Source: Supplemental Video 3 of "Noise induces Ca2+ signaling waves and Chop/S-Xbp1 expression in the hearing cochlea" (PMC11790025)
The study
The authors expose mice to defined levels of noise, measure expression of unfolded protein response genes, and image calcium live in hair cells or supporting cells of cochleae from neonatal and mature, hearing mice.

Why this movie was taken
It is part of the basic description of hair cells in the mature cochlea, without noise exposure. It shows a freshly dissected cochlear explant (apical turn, 8-10 kHz region) from an 8-week-old Myo15Cre-GCaMP6f mouse. The calcium sensor GCaMP6f (green, brighter when cytosolic calcium rises) is driven in hair cells. Single panel, line-scanning confocal optical section, 60x objective. Labels from top to bottom: IS, inner sulcus; IHC, inner hair cells; OHC, outer hair cells; OS, outer sulcus. One image every 2 s; the printed clock runs from 0 to 238 s in the usable frames, and some file frames are repeats. ATP (1 µM) is added to the bath at 120 s; a label marks it. Scale bar 20 µm.

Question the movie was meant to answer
What does calcium do in cells of the mature cochlea at rest, and does it change after ATP is added, and if so in which cells?

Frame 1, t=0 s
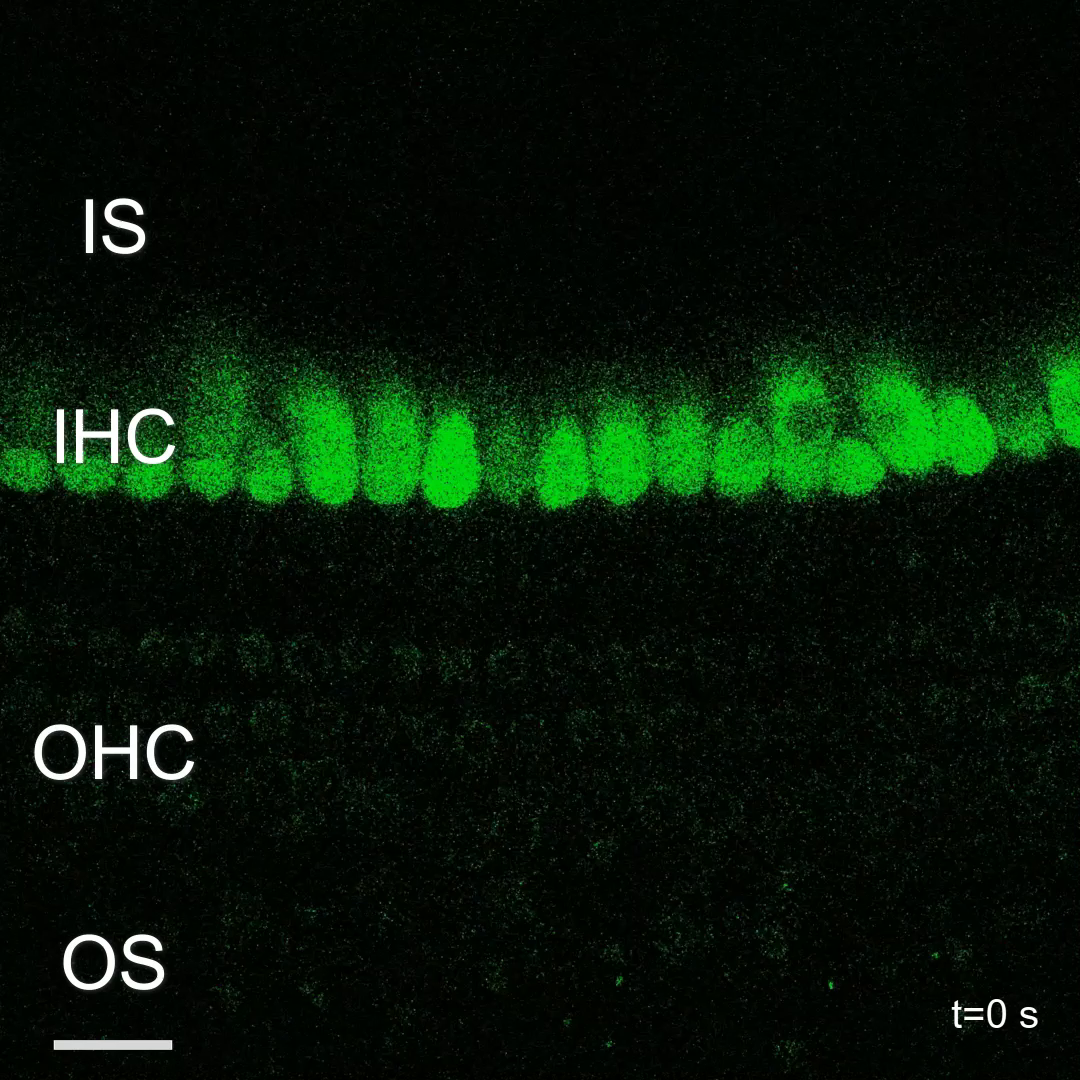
The mature organ of Corti here holds its two sensory populations side by side: a single row of inner hair cells, which pass sound signals to the auditory nerve, and the outer hair cells, which amplify vibration by changing length. In both, deflection of the hair bundle opens transduction channels and depolarises the cell; in inner hair cells, calcium then enters through basolateral Cav1.3 channels and triggers glutamate release. ATP can add to this through P2X channels or through P2Y receptors that release stored calcium, as shown in other cochlear preparations. The experiment asks whether adult hair cells change calcium spontaneously, and whether 1 µM ATP changes it.

At this starting point, the inner hair cells carry strong GCaMP6f signal through their plump bodies, while outer hair cells show only faint, ring-like profiles. That contrast need not mean higher calcium in inner hair cells, since sensor expression and focal depth probably differ too. The same caution applies to the dim inner hair cell between bright neighbours. The brightest cells look near saturation, so further rises there could be hidden. The sulcus regions are nearly dark, but the sensor is driven in hair cells, so supporting-cell calcium is largely unreported. One frame cannot show whether any cell is active.

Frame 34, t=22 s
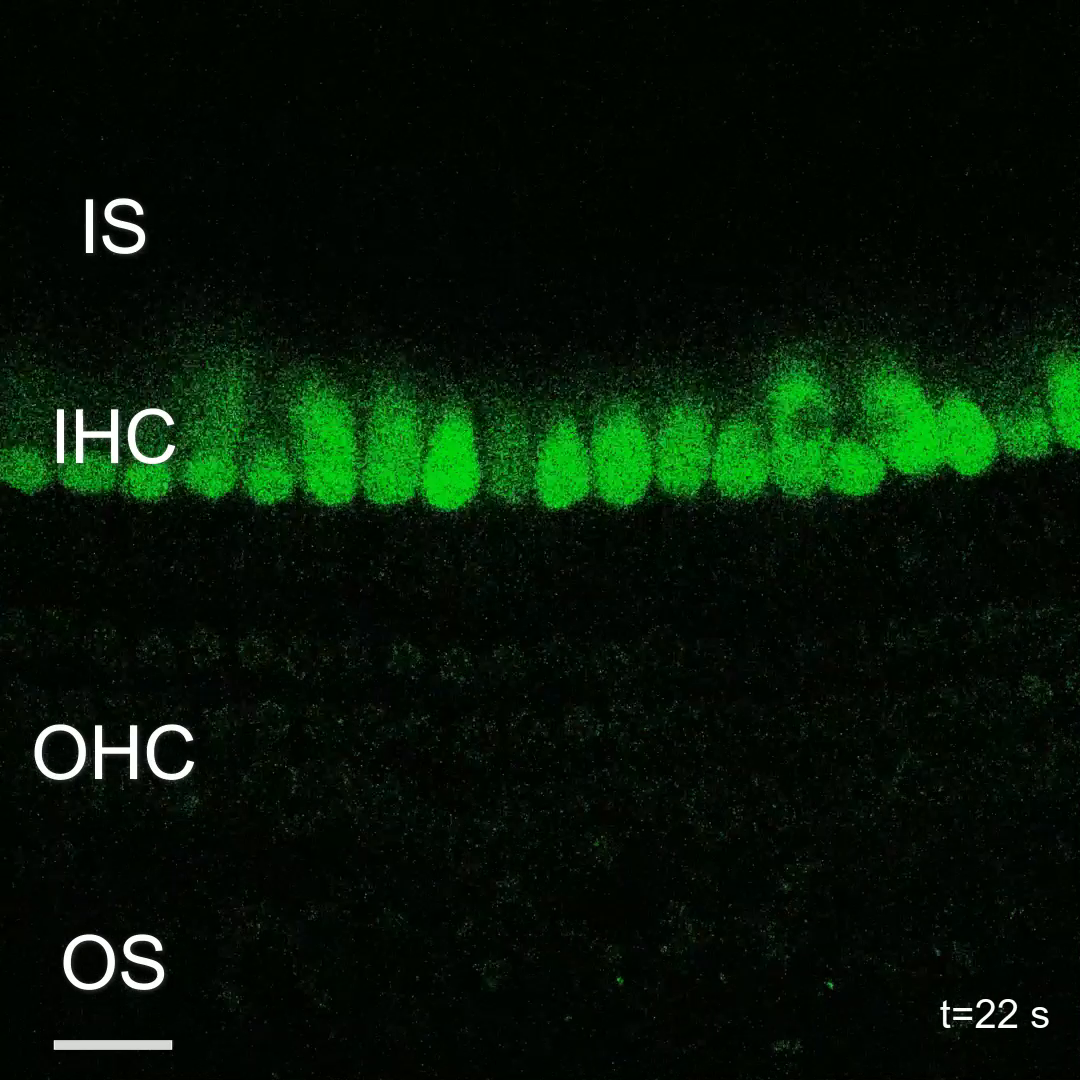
The mature hair cells hold their calcium steady at rest: over these 22 s, no inner hair cell flashes and no wave runs along the row. The bright cells stay bright and the dim cell stays dim, so their differences are not brief transients caught by chance. Lasting differences in sensor level, focus or resting calcium remain possible. The outer hair cells keep the same faint rings, with only noise-level flicker.

Before hearing onset, inner hair cells in other preparations fire spontaneous calcium action potentials, driven partly by ATP released from neighbouring supporting cells. With maturation, large potassium currents, including BK and KCNQ4, hold the membrane more negative and end this firing. The quiet seen here fits that mature state, with calcium entry probably balanced by buffering and pumps. It is still a short baseline: one image every 2 s could miss fast or local synaptic signals, and near-saturated cells could hide small rises.

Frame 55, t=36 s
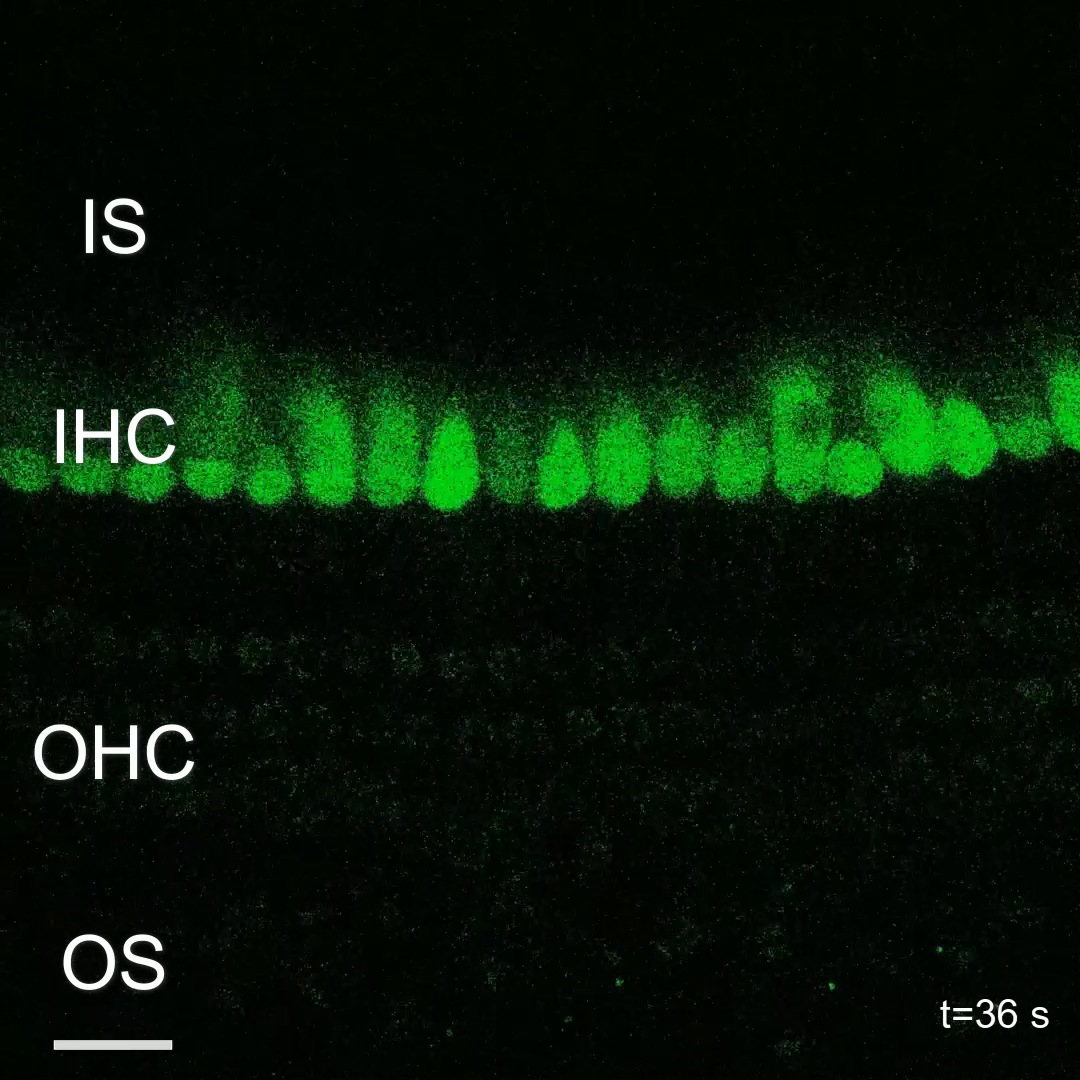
The hair cells stay at rest through 36 s: no inner hair cell shows a calcium transient, and no change passes from one cell to the next. The dim inner hair cell remains dim between its bright neighbours, and the outer hair cells only flicker at the noise level. If anything, the fainter signal around the upper parts of several inner hair cells is slightly thinner. Because many cells share this while their bright bodies persist, a small focus shift or mild bleaching is a likelier cause than a coordinated fall in calcium.

The longer quiet period strengthens the case against slow, repeating calcium waves like those in the prehearing cochlea, which in other preparations can recur up to minutes apart. It does not yet exclude rare ones. Nor does steady calcium mean the cells are silent: adult inner hair cells are known to have some Cav1.3 channels open at rest, supporting ongoing transmitter release, and their tiny calcium domains at the synapses would probably be lost in this whole-cell signal.

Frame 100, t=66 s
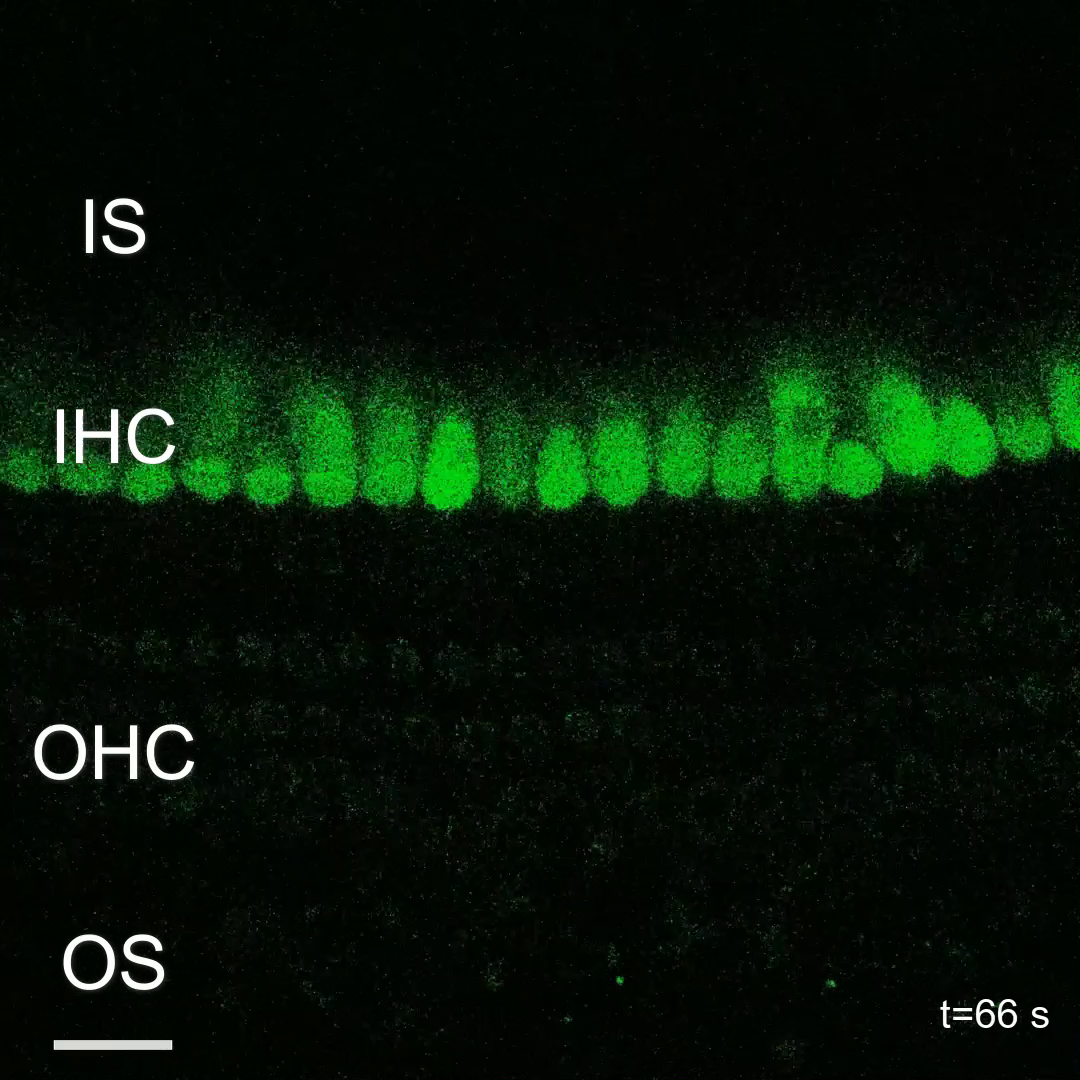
The mature hair cells keep their calcium nearly steady through 66 s: no inner hair cell shows a transient, and no wave passes along the row. The one possible exception is the dim inner hair cell. It keeps its early level to about 60 s, then in the last few seconds gains roughly a tenth while its two neighbours hold theirs, a change still too small to call an event. The outer hair cells keep their faint rings with only noise-level flicker.

The upper bodies of several inner hair cells look slightly dimmer, while their rounded ends facing the outer hair cells stay bright and stand out more. Because several cells share this slow shift, and the dark centre in one cell also looks less distinct, a small focal drift, perhaps with bleaching, explains it better than a calcium fall confined to one end of the cells.

With over a minute of quiet, frequent large calcium transients become unlikely here, so the cells probably have no strong ongoing purinergic drive. This gives a stable baseline for ATP, though rare events and small rises in the brightest cells could still be missed.

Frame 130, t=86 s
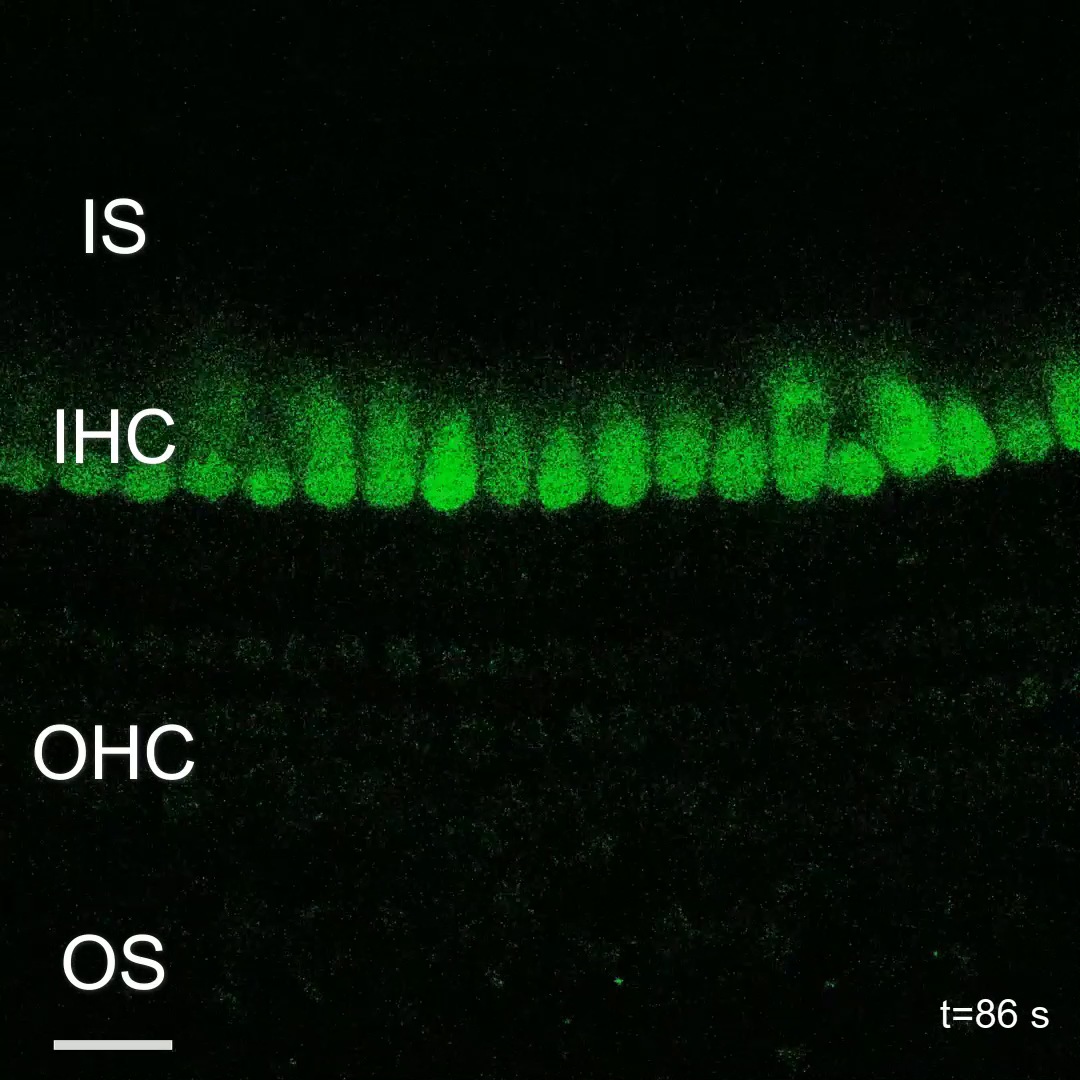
The formerly dim inner hair cell raises its cytosolic calcium on its own, before ATP is added. Its GCaMP6f signal climbs steadily through the whole interval rather than jumping: it is about a tenth above its early level at 66 s and about a third above it by 86 s, and it fills the cell body to its rounded end. The cells on either side keep their signal and shape, so a focus shift or bleaching cannot explain it, and no wave spreads along the row, although near-saturated neighbours could hide a small rise. The outer hair cells show only noise-level flicker.

GCaMP6f follows calcium within about a second or so, so a climb lasting tens of seconds is the cell's own slow change in calcium, not the sensor's lag and not a brief spike. A slowly growing depolarisation opening more Cav1.3 channels is a plausible cause; store release, or calcium handling failing after dissection, could look the same.

Resting calcium is therefore not steady in every cell, and this cell's early dimness probably reflected, at least partly, lower calcium.

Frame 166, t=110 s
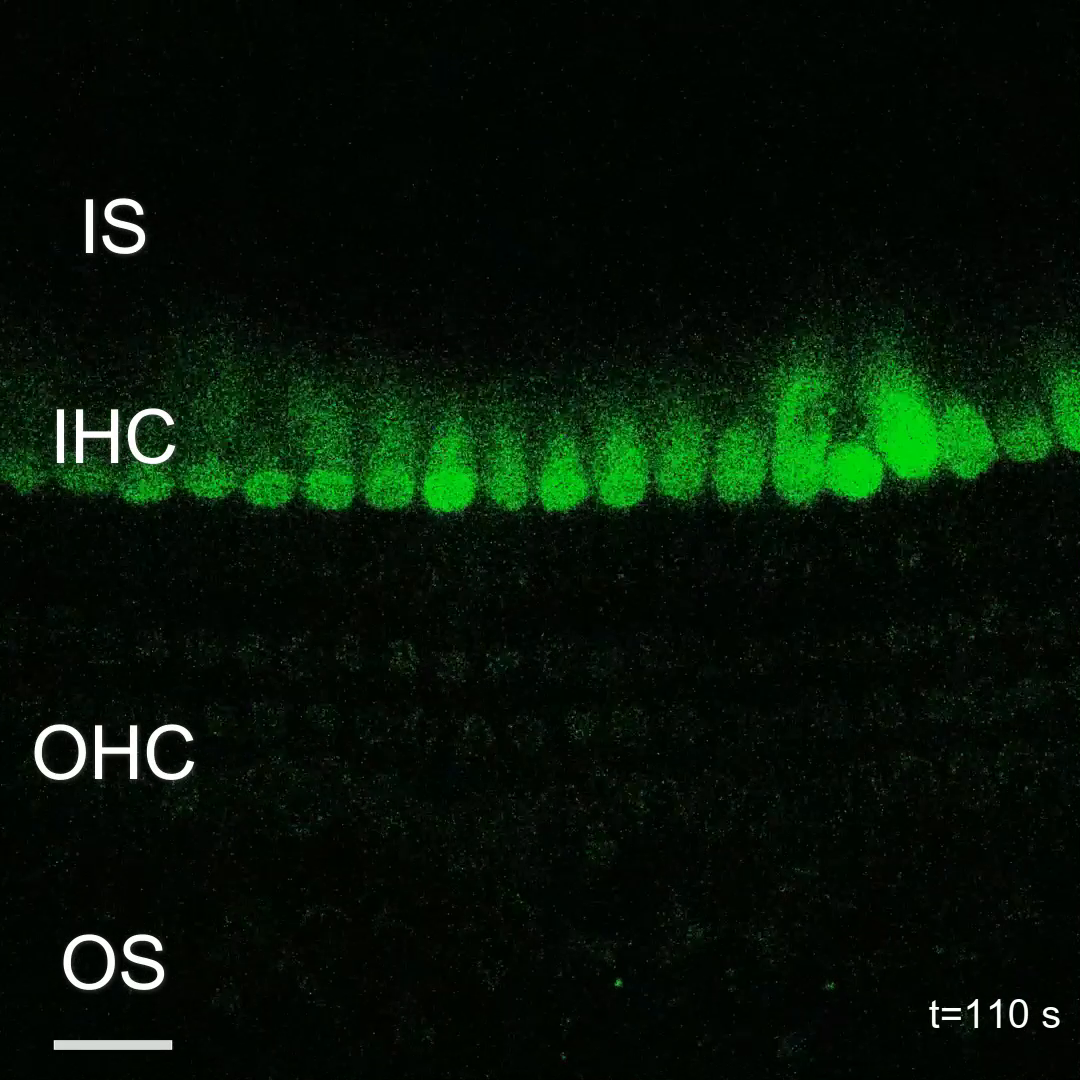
Three neighbouring inner hair cells raise their calcium abruptly at the end of this interval, still before ATP. At 108 s they are at their usual level; in the single image at 110 s the rounded cell and its larger neighbour reach the display ceiling, and the cell on their other side brightens throughout its cytoplasm while its nucleus stays dark. In the same image most other inner hair cells lose signal in their upper bodies, so the tissue has begun to slip in focus. Yet the rounded cell is now well above anything it showed at any earlier focus, and two cells become almost uniformly bright while the rest fade, so a calcium rise is much likelier than a tilt. The onset together with the slip suggests a mechanical disturbance reaching these cells, with shared depolarisation or local ATP release as other possibilities.

The formerly dim cell behaves differently. It goes on climbing until about 96 s, to over two-fifths above its early level, and then holds, which fits a new steady calcium level reached over half a minute. The outer hair cells show no clear response. The moving baseline will make comparison with ATP harder.

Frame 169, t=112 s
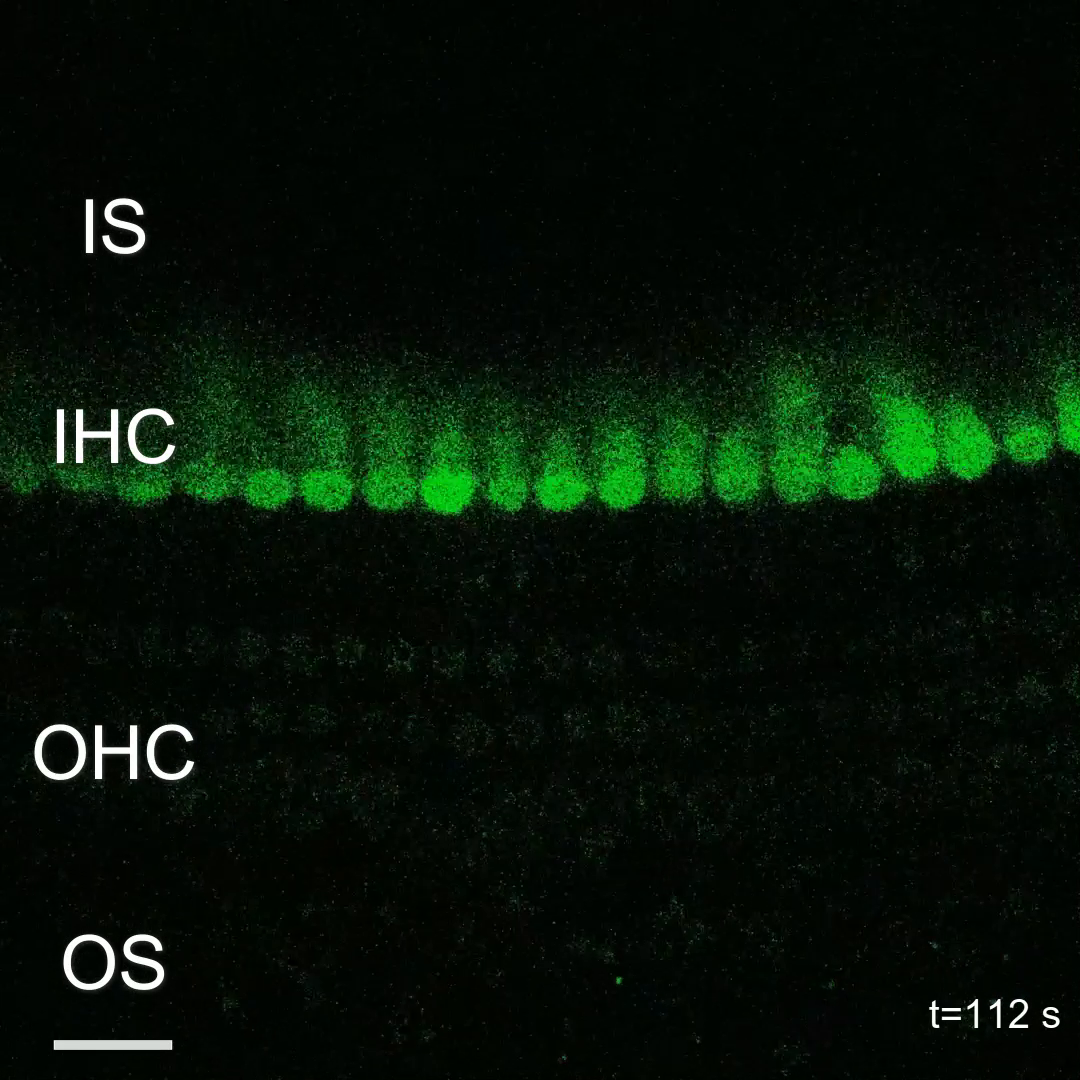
The three inner hair cells lower their calcium again within one 2 s step, still before ATP. The rounded cell and its larger neighbour drop from the display ceiling to slightly below their level at 108 s, and the third cell loses both its cytoplasmic signal and much of its upper body. Cells in the middle of the row hold their signal in the rounded ends while their upper bodies fade, and cells toward the far end dim, so the section is sliding as well; but neither bleaching nor a uniform loss of light would single out these three.

Together with the rise at 110 s, this is probably a shared calcium transient. It is seen in one image only, so it lasted less than about 4 s, unlike the slow, sustained climb of the formerly dim cell. GCaMP6f can follow such a fall if entry stops and buffers, plasma-membrane pumps and organelle uptake clear the calcium, which argues against permanent calcium overload in these cells. The cell beyond the group looks brighter and rounder only because the section cuts it differently. The outer hair cells show no clear response.

